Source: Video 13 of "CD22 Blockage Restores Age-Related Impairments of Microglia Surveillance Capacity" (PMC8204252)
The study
The authors use two-photon microscopy to film microglia, the resident immune cells of the brain, in acute brain slices from adult and aged mice. They test what an antibody that blocks the surface receptor CD22 does to the cells' shape and process movement.

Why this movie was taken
It is the control-antibody condition for the aged group. The slice comes from an aged (13-16 months) male CX3CR1-GFP reporter mouse and was kept for at least 90 min before imaging with an IgG isotype control antibody (5 µg/ml). GFP, shown in grey, labels microglia. The methods describe imaging in hippocampal CA1, more than 80 µm deep, with one microglia centred in the field; each time point is a stack of about 60 µm in 1 µm steps, shown as a maximum projection. Single panel, about 130 µm wide; 9 frames, printed clock 0 to 24 min, so about 3 min apart. Scale bar 20 µm.

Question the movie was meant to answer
What shape do microglia in an aged slice have after control antibody treatment, and how do their processes behave over time?

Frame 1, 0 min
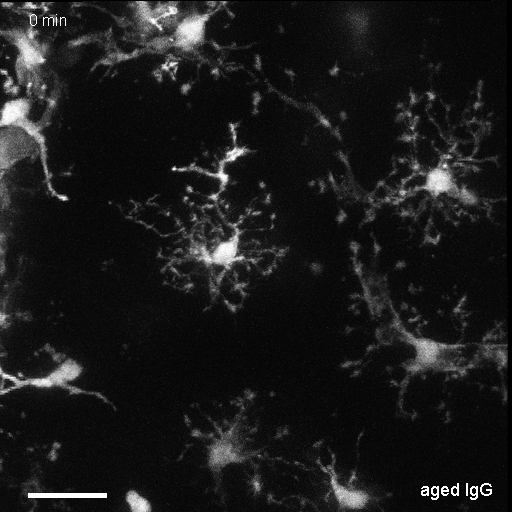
Microglia in this aged hippocampal slice still hold a ramified, surveying form, though not uniformly. The GFP reporter, driven from the fractalkine receptor locus, fills their cell bodies and processes. Microglia normally divide tissue into territories, and actin-driven extension and retraction lets their branches sample synapses, vessels and damage signals such as ATP while the soma stays put. CD22, a sialic acid-binding inhibitory receptor, is reported to rise on aged microglia and restrain phagocytosis. The isotype IgG should not block it, so this slice gives the aged baseline against which CD22 blockade is judged.

The central microglia has a compact soma and a bushy arbor of fine, tortuous branches about 40 µm across; the neighbour toward the upper right is similar. Above the central cell, a thicker, brighter branched process may be its own or another cell's, since the projection collapses depth. Other cells carry fewer, stouter processes, and some spread along tube-like paths that are probably capillaries, suggesting vessel-associated microglia or perivascular macrophages. The dark spaces hold unlabelled neurons, glia and neuropil. This mix could reflect ageing, location or slicing injury, and one frame cannot separate them or show motility.

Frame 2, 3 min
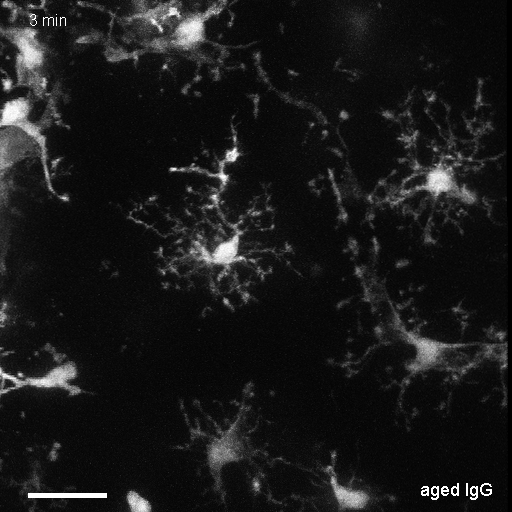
The aged microglia are actively surveying: most somata stay put while the fine branches are remodelled within three minutes. Because those cell bodies hold position, slice drift cannot explain this. Gains and losses occur together. The central cell sends a new thin process about 6 µm (roughly 2 µm/min) beyond its arbor, toward the vessel-aligned cell at the lower right, and rearranges the loops below its soma. The microglia at the lower left pulls back a long process by about 6 µm, also roughly 2 µm/min, and the side of its body that carries this process begins to draw in, by under 1 µm. Beneath the upper cell, a tangled tuft has disappeared. This probably reflects local actin assembly and disassembly, with no shared direction that would suggest chemotaxis toward one ATP source.

The thick branch above the central cell behaves differently: its side arm and a short, bulb-tipped side twig barely move, while its swollen end node rounds up and its upper tip thins and lengthens by about 2 µm. A continuous stalk to the soma in both frames favours it being this cell's own process. Stable trunks with labile tips fit ordinary surveillance.

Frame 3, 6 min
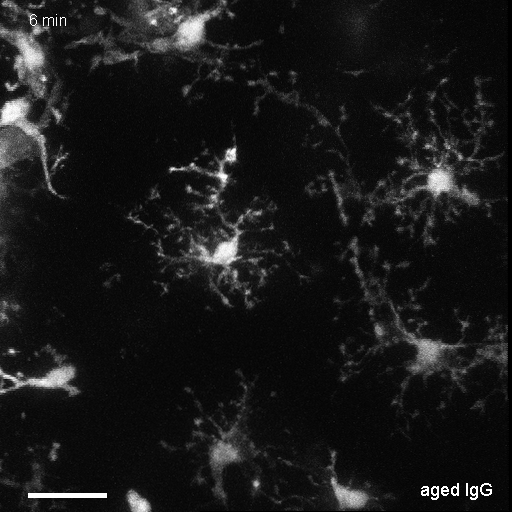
The microglia keep surveying by exchanging branches around largely fixed somata, and individual processes can now be seen behaving differently. On the central cell's thick branch, the tip above the swollen node, which had been lengthening, thins to a faint thread. The side arm again barely moves, and the short, bulb-tipped twig on the stalk, about 6 µm long, keeps its bulb in the same place as before. The thin process sent out toward the lower-right vessel-aligned cell now ends in a small fork, and the arbor beneath the soma looks slightly sparser.

Neighbours show the same mix: the lower-left cell loses its thin leading filament and keeps only a stub, the lower-right cell gains fine twigs, and the vessel-associated cell at upper left loses the bulb on its long process while a nearby twig forks.

Bulbs and forks are probably sites where actin-rich tips pause, sample or branch, but actin is not labelled; a bulb that stays put for 6 min fits a held contact better than a fresh probe. Gains and losses still share no direction, so these aged cells remain motile without evidence of a convergent injury response. A branch moving out of the imaged depth could mimic some losses.

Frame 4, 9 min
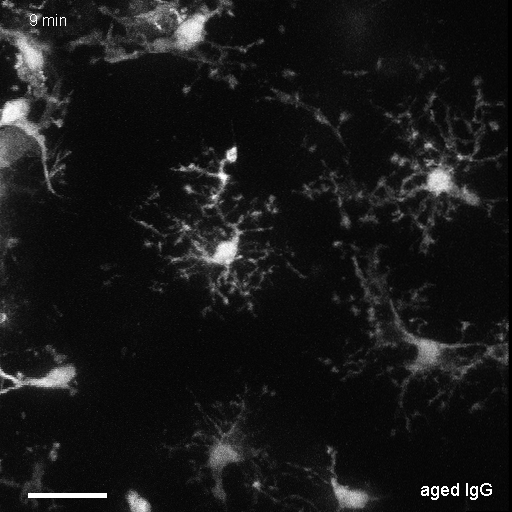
The microglia go on surveying, and the neighbouring arbors begin to approach each other. Twigs on the side of the upper-right cell that faces the central cell advance by about 4 µm (just over 1 µm/min), and the empty strip between the two arbors narrows from about 6.5 to 3 µm. Both cells may simply be sampling unoccupied neuropil.

Individual probes remain short-lived. The central cell's thin process toward the lower-right vessel-aligned cell loses its terminal fork, and its visible link to the arbor fades while the outer segment stays in place. It is therefore probably thinning or rerouting rather than being severed. The same cell refills the arbor beneath its soma with fine twigs, so the sparseness at 6 min was transient turnover. The thick branch's side arm keeps its length but loses its blunt, bright tip, becoming tapered and frayed, probably as local cytoskeleton or cytoplasm redistributes.

The upper-left vessel-associated cell expands its forked twig into a small fan while its parent shaft stays in place and the curved end of that shaft thins. Even this less ramified cell makes labile twigs from a longer-lived trunk. Nothing yet shows the cells gathering on one point, as they would around an injury.

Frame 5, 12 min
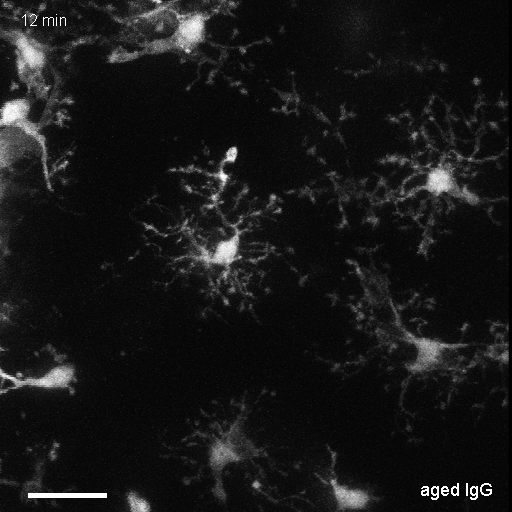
The central microglia extends its arbor toward the upper-right cell while its soma holds position. It raises a new branch of about 8 µm on that flank, loses a straight twig about 8 µm long just below, and a branch between them now runs unbroken into a bulb-tipped fork. Twigs of the upper-right cell edge closer as well, so in projection the two arbors come within about 1 µm of each other. Material from the retracting twig may be reused in the new branches, but this cannot be seen. Whether the neighbours touch, and whether contact guides them, also cannot be told without depth.

Beyond the soma's lower flank, the slender outer process is again traceable to the arbor as a fine thread, which supports thinning rather than severing at 9 min. Its tip keeps its place as the end swells, perhaps a pause in probing. The fine filament above the thick branch's swollen node is gone, while the node and side arm persist.

The upper-left vessel-associated cell loses the thin curved end of its shaft, about 3 µm, and the top vessel-associated cell thickens one arm. These changes still look like local surveillance, now with two neighbours probing the space between them, rather than a gathering on one injury.

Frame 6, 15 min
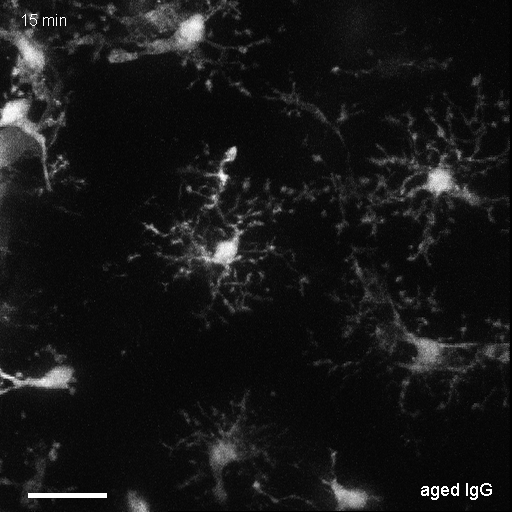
The central microglia dismantles part of the thick branch's long side arm, while its soma and the main stalk hold position. The side arm keeps a bright stub of about 4 µm, but the outer 8 µm or so fades to a faint haze along its old path. The arm probably thinned or partly withdrew, although a shift in depth or movement during the stack could also blur it. Just below, on the same stalk, the bulb-tipped twig loses the fine filaments around it and stands clear, its tip unmoved, so the shorter twig is now the steadier of the two.

The cell also replaces its bulb-tipped fork with many short twigs reaching toward the upper-right cell, and the two arbors now meet or overlap in projection. This could be exploration of shared space or contact between neighbours at different depths. Twigs below the soma spread slightly outward. The upper-left vessel-associated cell extends a second twig by about 4 µm (roughly 1.3 µm/min) beside its shaft.

Apart from the approach of these two arbors, gains and losses remain scattered, so local surveillance is still the best reading: stability belongs to a branch for minutes, not permanently.

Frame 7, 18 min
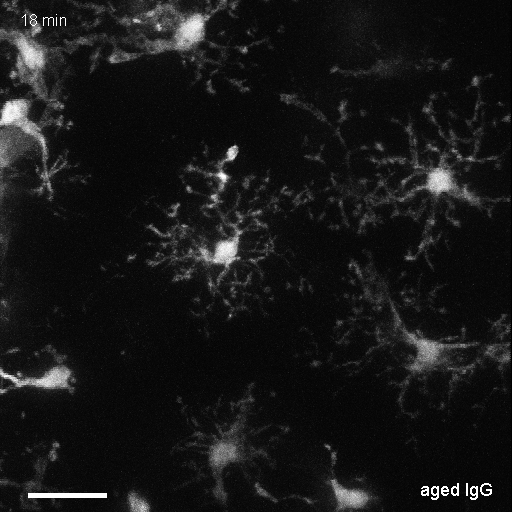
The central microglia rebuilds part of the side arm that faded at 15 min. The arm again runs from the stalk's branch point for about 8 µm and now ends in a small bulb, but its former outer 4-5 µm does not return. It therefore probably did withdraw at its end, while movement or thinning explains the blurred middle part. The bulb-tipped twig just below stays put, while a short, hooked process about 4 µm long appears at the arbor's edge below them, its base unclear in projection.

The upper-left vessel-associated cell turns its clumped fan into straighter, finger-like twigs and clearly joins one to the opposite side of the shaft. The shaft tip advances about 2 µm (under 1 µm/min), probably by local actin assembly. In contrast, a long vessel-aligned process between the top and upper-right cells loses its frayed end and becomes blunt, about 4 µm shorter.

The central and upper-right arbors remain interleaved across their former gap, with new short twigs between them. Most somata stay fixed, but the lower-left cell's body draws in slightly further toward its remaining processes. Elsewhere gains and losses are scattered, so these aged cells keep surveying locally.

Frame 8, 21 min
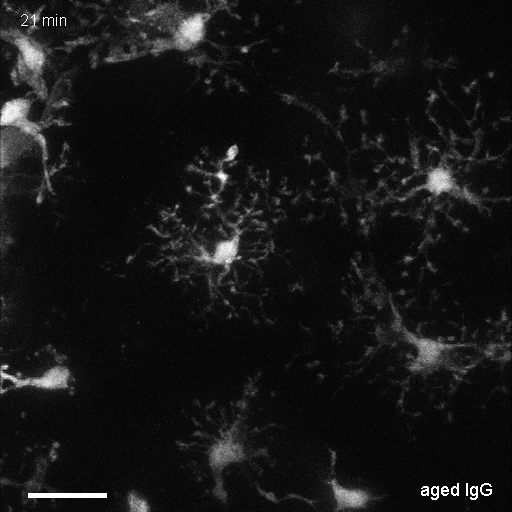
The central microglia keeps its soma, thick stalk and shortened side arm in place and remodels mainly at the arbor's edge. The hooked process there gives way to a frayed tuft of twigs about 5 µm across, so it probably branched or unfolded. Farther out, a bulb that looked detached at 18 min is now joined to the arbor by a thin, curved thread, while the bulb itself barely moves. It was therefore probably a tip on a neck too thin or too briefly positioned to detect, rather than a shed fragment.

The upper-left vessel-associated cell merges or withdraws its separate fingers into one knobbly twig, and the separate second twig it had extended by 15 min disappears. The twig on the opposite side of its shaft becomes bulb-tipped and extends about 2 µm, while near its soma clumped tips give way to a slender, tapered process.

The persistence of what remains of the side arm supports longer-lived scaffolds with labile ends. Central and upper-right twigs still lie within about 2 µm of each other in projection, exchanging pieces without building up on any one spot, so this looks like shared-border probing rather than a response to an injury.

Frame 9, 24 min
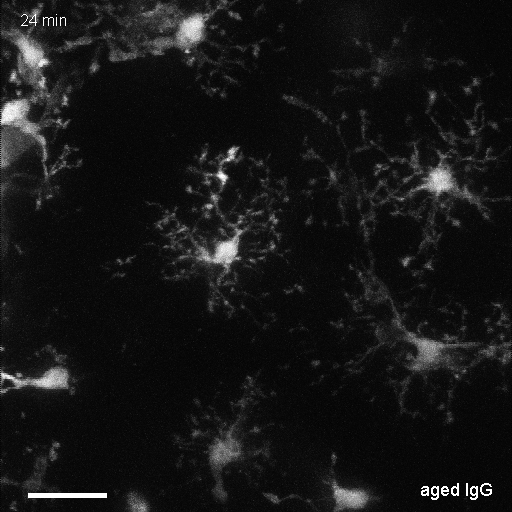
The aged microglia keep surveying to the end of the recording, swapping fine branches around mostly fixed somata. The central cell now loses the stout process that had extended from its flank facing the upper-left vessel-associated cell since the start, leaving a ring-like tuft of twigs. Its twigs and those of the upper-right cell also part, with a clear gap of about 3-4 µm between the arbors again. The approach was therefore a transient probe of their border, not a lasting contact.

The same cell holds its stalk and bulb-tipped twig, but its side arm thins again and its swollen node shrinks. A faint haze above the arm resolves into a short process of about 4 µm. Farther out, the curved thread disappears and its bulb gives way to small branched pieces, again probably on an undetectably thin neck.

The upper-left vessel-associated cell opens its knobbly twig into a two-armed fork reaching about 3-4 µm farther out (roughly 1 µm/min), while its shaft fades beyond the branch point and leaves only faint fragments near the old tip. Actin assembly probably drives the fork.

Across 24 min, these control-treated cells remain motile, the bushy ones ramified, without gathering on one target; whether ageing slows them requires the adult comparison.

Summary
Microglia patrol tissue by extending and retracting fine branches, a process known to depend on actin, while the soma usually stays put. In this aged slice, the central and upper-right cells stayed ramified for 24 min and replaced many thin twigs between 3-min frames. Measured tip changes were about 1-2 µm/min. The central cell's thick stalk and a bulb-tipped twig on it lasted throughout, but its side arm was long until 12 min, faded at 15, was shorter when it returned at 18, and was fragmentary by 24. Vessel-associated cells also renewed twigs: the upper-left one built forks and fans from 6 min while its shaft end dwindled. The lower-left cell differed, losing most of its long process by 6 min while its body drew in about 2 µm; the other measured somata held position. The clearest shared direction was local: between 6 and 15 min the central and upper-right arbors grew into the strip between them, then parted partly by 24. Other gains and losses were scattered, which fits local surveillance better than chemotaxis to one injury. CD22 activity was not reported by GFP.

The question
Partly answered. After control IgG, microglia in this aged slice ranged from bushy, ramified cells (central and upper-right, 0-24 min) to less branched cells with stout or vessel-aligned processes. Their processes were motile: twigs turned over in every interval, as comparing 0, 6 and 12 min shows, while main trunks were longer lived. The side arm at 12, 15, 18 and 24 min, and the loss of the central cell's stout lateral process between 21 and 24 min, show that even sturdy branches can change. The movie cannot show whether ageing altered shape or speed, or what CD22 blockade does, since it holds one slice and one condition. Projection and 3-min sampling hide depth movements and brief probes.

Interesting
First, the lower-left cell retracts its long process and the same side of its body draws in about 2 µm (up to 4 µm at one corner), just over half of it by 12 min and the rest gradually to 24. Its opposite, forked processes do not move, so the cell shortens toward them while its neighbours hold position. This could be early migration, rounding up or slicing stress. I am fairly sure of the shift, less of the cause; hours-long imaging with a death dye and P2Y12 blockade would help.

Second, the central and upper-right arbors approach each other. The gap between them is about 8 µm at 0-3 min, 6.5 at 6, 3 at 9, about 1 or less at 12-15, 1-2 at 18-21 and 3-4 at 24. This could be contact-dependent territory keeping, chance exploration, or overlap at different depths. Confidence is high for the approach in projection, low for contact; unprojected stacks of differently coloured neighbours, then ablation of one cell, would test it.

Third, the node on the central cell's thick branch rounds up within 3 min as the tip beyond it is lost, and then shrinks slowly. A slight dark slit at 18 min is too narrow to count as a cavity, so a phagocytic cup or vacuole is only a guess beside simple retraction or a folded process. Confidence is low; high-resolution stacks with labelled synapses or debris and a lysosomal dye could distinguish these.

